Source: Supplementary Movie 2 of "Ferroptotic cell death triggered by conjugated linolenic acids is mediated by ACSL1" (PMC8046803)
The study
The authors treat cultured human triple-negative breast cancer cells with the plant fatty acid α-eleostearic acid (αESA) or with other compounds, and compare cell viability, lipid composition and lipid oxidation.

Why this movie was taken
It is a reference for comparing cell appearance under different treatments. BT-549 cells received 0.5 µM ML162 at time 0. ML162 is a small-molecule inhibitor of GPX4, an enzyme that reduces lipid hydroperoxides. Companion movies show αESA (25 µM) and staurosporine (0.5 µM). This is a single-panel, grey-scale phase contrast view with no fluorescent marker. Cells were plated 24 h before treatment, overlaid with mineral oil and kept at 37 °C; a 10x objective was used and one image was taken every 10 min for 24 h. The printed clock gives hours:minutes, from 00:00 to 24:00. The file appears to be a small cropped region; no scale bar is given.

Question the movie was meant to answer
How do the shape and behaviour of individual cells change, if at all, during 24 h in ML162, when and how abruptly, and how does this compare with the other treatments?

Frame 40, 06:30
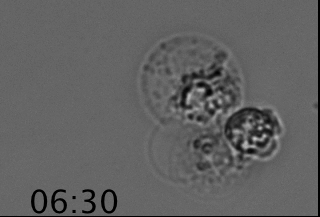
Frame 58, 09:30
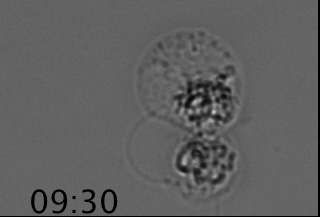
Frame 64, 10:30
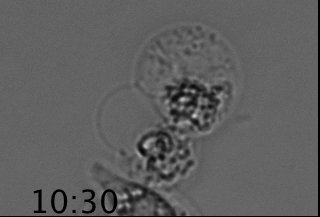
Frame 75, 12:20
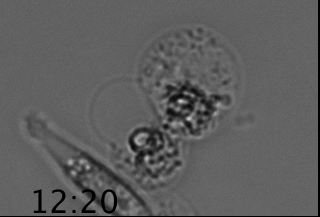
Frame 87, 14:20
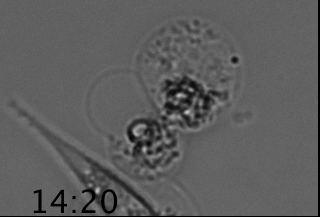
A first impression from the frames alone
The dead cell's clear cytoplasm becomes granular over hours, then seems to set into a fixed pattern. Seen: at 06:10-07:30 the envelope is pale with scattered granules. It is visibly more filled by about 11:30-13:00 and coarsely granular from about 19:00 to 24:00. Earlier, loose granules change position between frames, but in the close-ups from about 20:40 to 24:00 much of the texture, including an oblique streak beside the clump, keeps its arrangement. The neighbour's sac stays clear under the same focus changes, so defocus alone is a poor explanation. Inference: organelles may break up and disperse from the clump, or protein, calcium salts or crosslinked lipid-protein material may precipitate and gel long after the membrane became leaky. The notes describe shuffling granules but not this slow increase or late arrest.

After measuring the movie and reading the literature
A dead cell slowly turns granular, then sets
In 2 of 4 dead-cell compartments followed for many hours, a pale balloon or sac slowly filled with coarse grain and its pattern then nearly stopped changing; in one of them, a single wandering particle came to a lasting stop, but the cause is untested.

What cannot be tested comes first: these movies have no z-stack, dye, tracer set or pH record, so the cause is open. What can be counted is 2 of 4 dead-cell compartments followed for many hours that turned granular and then nearly stopped changing.

The first is the one the reader named. A BT-549 cell killed in ML162 leaves a large pale balloon with its organelles clumped on one side. Registered on that clump, its texture is flat from 06:10 to about 10:50, then about doubles, to 13.9 by 24:00, while blank field is unchanged. Jitter shared by the movies lets Movie 3 act as a focus gauge; it does not predict the texture, and matched early and late frames still differ. The gauge is imperfect, since those corpses may change too.

The setting is late and incomplete. Early grains were not freely diffusing. The changing component rose from about 4 to 5.5 before dropping to 3.3 after f134. Lag-1 correlation reaches 0.94, but lag-12 is only 0.81. Grain count hardly rises; contrast does. The rim meanwhile draws in 7-12% in most measurable directions.

The second is a sac on a staurosporine-killed cell in Movie 3. It begins clear with one wandering particle, becomes grainy, and after f117 the particle never moves more than 1.4 px per frame; the pattern locks by f126. The particle stopped beside the cell body, so it may have stuck, and the sac's earlier correlation was not steadily low.

Against generality, the smaller ML162 corpse's sac stays clear, and a third corpse's dome looks mostly pale (by eye). Movie 1's corpses are too young, and its older granular corpse gains no texture.

Condensation of retained debris in a shrinking envelope fits best, at about 45%. Flattening or wrinkling alone is close behind. A late change in the medium is possible, because clock time and corpse age cannot be separated in these two cases. One staurosporine example shows that ferroptosis is not required for the appearance, no more.

The passages and Figs 1-2 of the source paper mention sudden death, not corpses; Figs 3-9 were not opened. The nearest opened paper, PMC10987646, reports ballooning and its loss by about 5 h. Left as new is a persistent envelope that turns granular and nearly sets, in one ML162 corpse and one staurosporine sac.

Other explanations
1. Contraction, flattening or wrinkling of the envelope (about 32%): FOR, rim moves in 7-12% over the same hours; collapse would bring grains into focus and pin them; the oblique streaks could be wrinkles (seen, not tested). AGAINST, that contraction by concentration alone should not double contrast (inference); height unmeasured, so it cannot be excluded.
2. Plate-wide late change, e.g. pH drift or mineral precipitation under oil (about 14%): FOR, both sites set at about 19-22 h, and shared jitter suggests one run. But both compartments also ballooned within a few hours of each other (about f32-38 in Movie 2, about f47-61 in Movie 3), so clock time and corpse age cannot be separated. AGAINST, the clear sac and blank field do not gain texture. No CO2 or pH record in the Methods passage read.
3. Breakdown and dispersal of the organelle clump (about 5% as sole cause): FOR, clump SD falls about 12%. AGAINST, no outward flow seen by eye (not measured).
4. Slow focus drift (about 3%): opposed by the gauge and matched frames, with the gauge's limits; it cannot stop a moving particle.
5. Microbial growth (about 1%): no growth outside corpses by eye; antibiotics in the medium.
The reader's calcium-salt and crosslinked lipid-protein ideas are untestable here.

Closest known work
Nearest opened: PMC10987646 (passages). Ferroptotic macrophages, ML162 included, balloon; wild-type cells lose the balloon by about 5 h through NINJ1-dependent rupture. Same: ballooned cells after GPX4 inhibition. Left as new: one envelope that persists about 18 h, turns granular and nearly stops changing.
PMC10657445 (opened in passages): NINJ1 permeabilisation after metabolic death in ferroptosis and secondary necrosis. Same: a late step shared by death types. Differs: no mobility of contents in the passages read.
PMC6994697 (opened in passages): quantitative-phase time-lapse of apoptosis, secondary necrosis and lytic death. Same: label-free dying cells. Differs: no late granular filling or setting in the passages read.
PMC4850707 (abstract only, not opened): pH-driven fluid-to-solid cytoplasm with reduced organelle and tracer mobility. Same: arrest with macromolecular assembly. Differs: living dormant cells.
PMC7697660 (abstract opening only, not opened): oxidised LDL and calcium phosphate precipitation; a lead for rival 2 only.

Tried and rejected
Circle fits to the rim were unstable (radius 31-56 px), so radial positions were used, where some directions gave no value or an inner-edge hit. Lag correlation in the clear sac (0.63-0.88) was contaminated by sac edges and replaced by a blank-field null. Unmasked Movie 3 sac correlation included the moving particle; it was masked. Freely diffusing early grains: rejected. Focus drift: opposed, within the gauge's limits. My first draft said the two compartments ballooned at clearly different times; they did so within a few hours, so that argument is withdrawn. Ten searches (37 and their pairs) found no description, but cover open titles and abstracts only.

